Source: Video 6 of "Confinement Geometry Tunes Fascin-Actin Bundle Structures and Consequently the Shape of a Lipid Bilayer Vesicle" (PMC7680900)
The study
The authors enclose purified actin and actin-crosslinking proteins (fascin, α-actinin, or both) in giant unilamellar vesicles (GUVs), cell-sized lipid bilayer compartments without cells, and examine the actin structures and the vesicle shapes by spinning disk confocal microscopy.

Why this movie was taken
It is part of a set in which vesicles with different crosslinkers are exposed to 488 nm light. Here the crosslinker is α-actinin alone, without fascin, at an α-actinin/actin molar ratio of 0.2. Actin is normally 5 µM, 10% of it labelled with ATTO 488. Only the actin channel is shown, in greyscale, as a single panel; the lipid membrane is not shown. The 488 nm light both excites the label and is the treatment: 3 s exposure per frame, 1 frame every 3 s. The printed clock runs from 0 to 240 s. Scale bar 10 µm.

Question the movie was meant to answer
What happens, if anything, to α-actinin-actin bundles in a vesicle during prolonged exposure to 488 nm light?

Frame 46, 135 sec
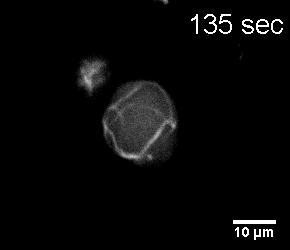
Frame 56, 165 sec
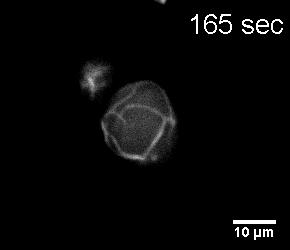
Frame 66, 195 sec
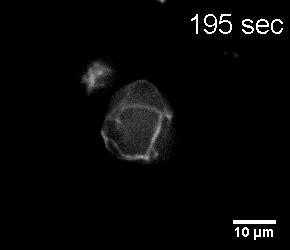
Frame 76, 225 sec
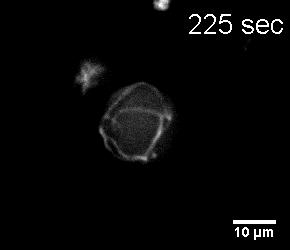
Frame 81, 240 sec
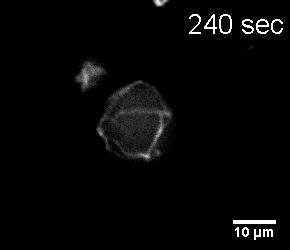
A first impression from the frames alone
The α-actinin vesicle goes from nearly round to polygonal during exposure while its bundles persist. Seen: the actin-filled outline is nearly round at 0-75 s, tapers by about 171 s, and by 240 s has corners at the apex, left flank and right junction with straighter sides between. Known: cutting a sphere at any level gives a circle, so tilt alone cannot make corners. Inference: the membrane gained excess area or the vesicle lost volume, and stiff bundles that light did not dissolve now prop it out. Lipid photo-oxidation, leakage or osmotic water loss during imaging could supply the slack. Alternatively, the light or crosslink turnover changed the network so that it pushes harder. My notes say fascin vesicles in the same set round up, so a shape response in the opposite direction would be notable.

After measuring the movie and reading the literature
Actin-caged vesicle's outline grows more angular under light
In the one vesicle filmed whose α-actinin-actin bundles survive four minutes of blue light, weak corners present from the start become about 1.7 times stronger while outline and bundles turn together by about 25 degrees, but without a membrane channel, a z-stack or a dark control nobody can say whether the vesicle truly sagged onto its bundles or was merely seen at another level, or whether light had any part in it.

First, what is missing. Deciding whether this vesicle truly changed shape needs a z-stack or membrane channel; deciding whether light did it needs an unexposed α-actinin vesicle. The paper's files hold neither, and this is one vesicle in one movie (1 of 1 measurable; the neighbour is too blurred).

The paper asked whether blue light dissolves bundles held together by α-actinin alone. It does not in this movie: they remain to 240 s. The first reader saw the vesicle turn from round to polygonal.

The outline does become more angular. Circularity falls from 0.98 to 0.88, and rms departure from a circle rises from 3.9% to 7.2% of the radius. Because the movie loses about 65% of its brightness over a clipped black background, I dimmed the first frames to match each later time. Up to 96 s the outline is close to this control; afterwards it exceeds it, ending at 7.3% against at most 4.6%.

Two corrections follow. Weak corners already sit near bundle junctions at the start. And outline and rim actin rotate together by about 25 degrees, mostly between 81 and 186 s. With rotation undone, the late outline is the early one amplified about 1.7-fold (correlation 0.9). The vesicle was therefore not a sphere at first, and the argument that tilt cannot make corners does not hold.

Two explanations are nearly tied. The vesicle may have gained slack and draped over its bundles (about 43%), or the slice may have moved to a more angular level of an already deformed body (about 41%). Against slack: in-plane area ends within the control range. For a level change: the neighbour sharpens 2.2-fold, beyond dimming, with a trend that correlates 0.81 with the shape excess, and area rises briefly near 96-126 s. Against it: step-to-step changes do not correlate (-0.20).

In all five other movies, which contain fascin, bundles dissolve and the main vesicle rounds up by eye, measured cleanly only in Video 2. An opposite direction when bundles survive would be expected, but is inference.

The paper prints this vesicle in Supplementary Fig. 3e without remark, and already shows angular fascin vesicles in Fig. 2B. That actin shapes slack vesicles, and that light removes this support, is known from PMC8050101. Only the growing angularity with surviving bundles is left as new, in one vesicle, cause untested.

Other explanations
1. Focus drift or out-of-plane turning of an already non-spherical vesicle, about 41%. For: corners pre-exist; 24-26 deg in-plane rotation; neighbour sharpens 2.2-fold, beyond dimming, and this trend correlates 0.81 with the shape excess; area rises at 96-126 s; the two lower-right strands seen early appear as one later (a check picture). Against: no step-to-step link between focus and shape (-0.20); the outline pattern is retained (0.91). The first reader's argument that a cut sphere is always a circle does not exclude this, because the vesicle was not a sphere at the start.
2. The network pushes harder or remodels (photo-crosslinking, bundle merging), about 8%. For: strands may merge. Against: no motor listed in the inner solution; force and stiffness not measured.
3. Bleaching and clipping as the main cause, about 5%. Tested: at most 4.6-4.7% rms against 7.2-7.3% seen.
4. Lipid photo-oxidation alone, about 3%. Against: the paper says light without actin has no impact on vesicle shape, though no data are shown and a sphere might hide small excess area. It could still be a source of slack under the best explanation.

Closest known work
Nearest: PMC8050101 (opened at passages): encapsulated actin induces and stabilises arbitrary shapes in osmotically deflated vesicles; increased laser power depolymerises the actin and the shape relaxes, often to a spheroid. Same: bundles shape slack vesicles; light as treatment. Different: there shape is lost as bundles dissolve; here bundles survive and angularity grows. Left as new: only that time course, in one vesicle.
PMC7680900 (source, opened): fascin vesicles round up under light; angular fascin vesicles in Fig. 2B.
PMC8478941 (opened at passages): same group, α-actinin and fascin; rings and peripheral asters can occasionally deform GUVs; no growing angularity under light in the passages read.
PMC8323123 (abstract in search only): added photosensitiser and light give lipid peroxidation and transient pores within minutes. PMC12550850 (abstract in search only): deflation of adhered vesicles, no actin.

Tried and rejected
Dimming/clipping/noise simulation and at each time point: explains part only. Blurring late frames: does not restore roundness. Area as proxy for volume: end value inside the dimming control, so no support for deflation. Focus-shape link: trend correlation 0.81, no step-to-step link, inconclusive. Neighbour as internal shape control: too blurred. Automatic outlines in Videos 3-5 and Video 1: failed through haze, low contrast or wrong objects, so these were judged by eye only. Fourier modes 4 and 5 alone were not decisive against dimming. The 0.6 contour was discarded because it broke into the interior.

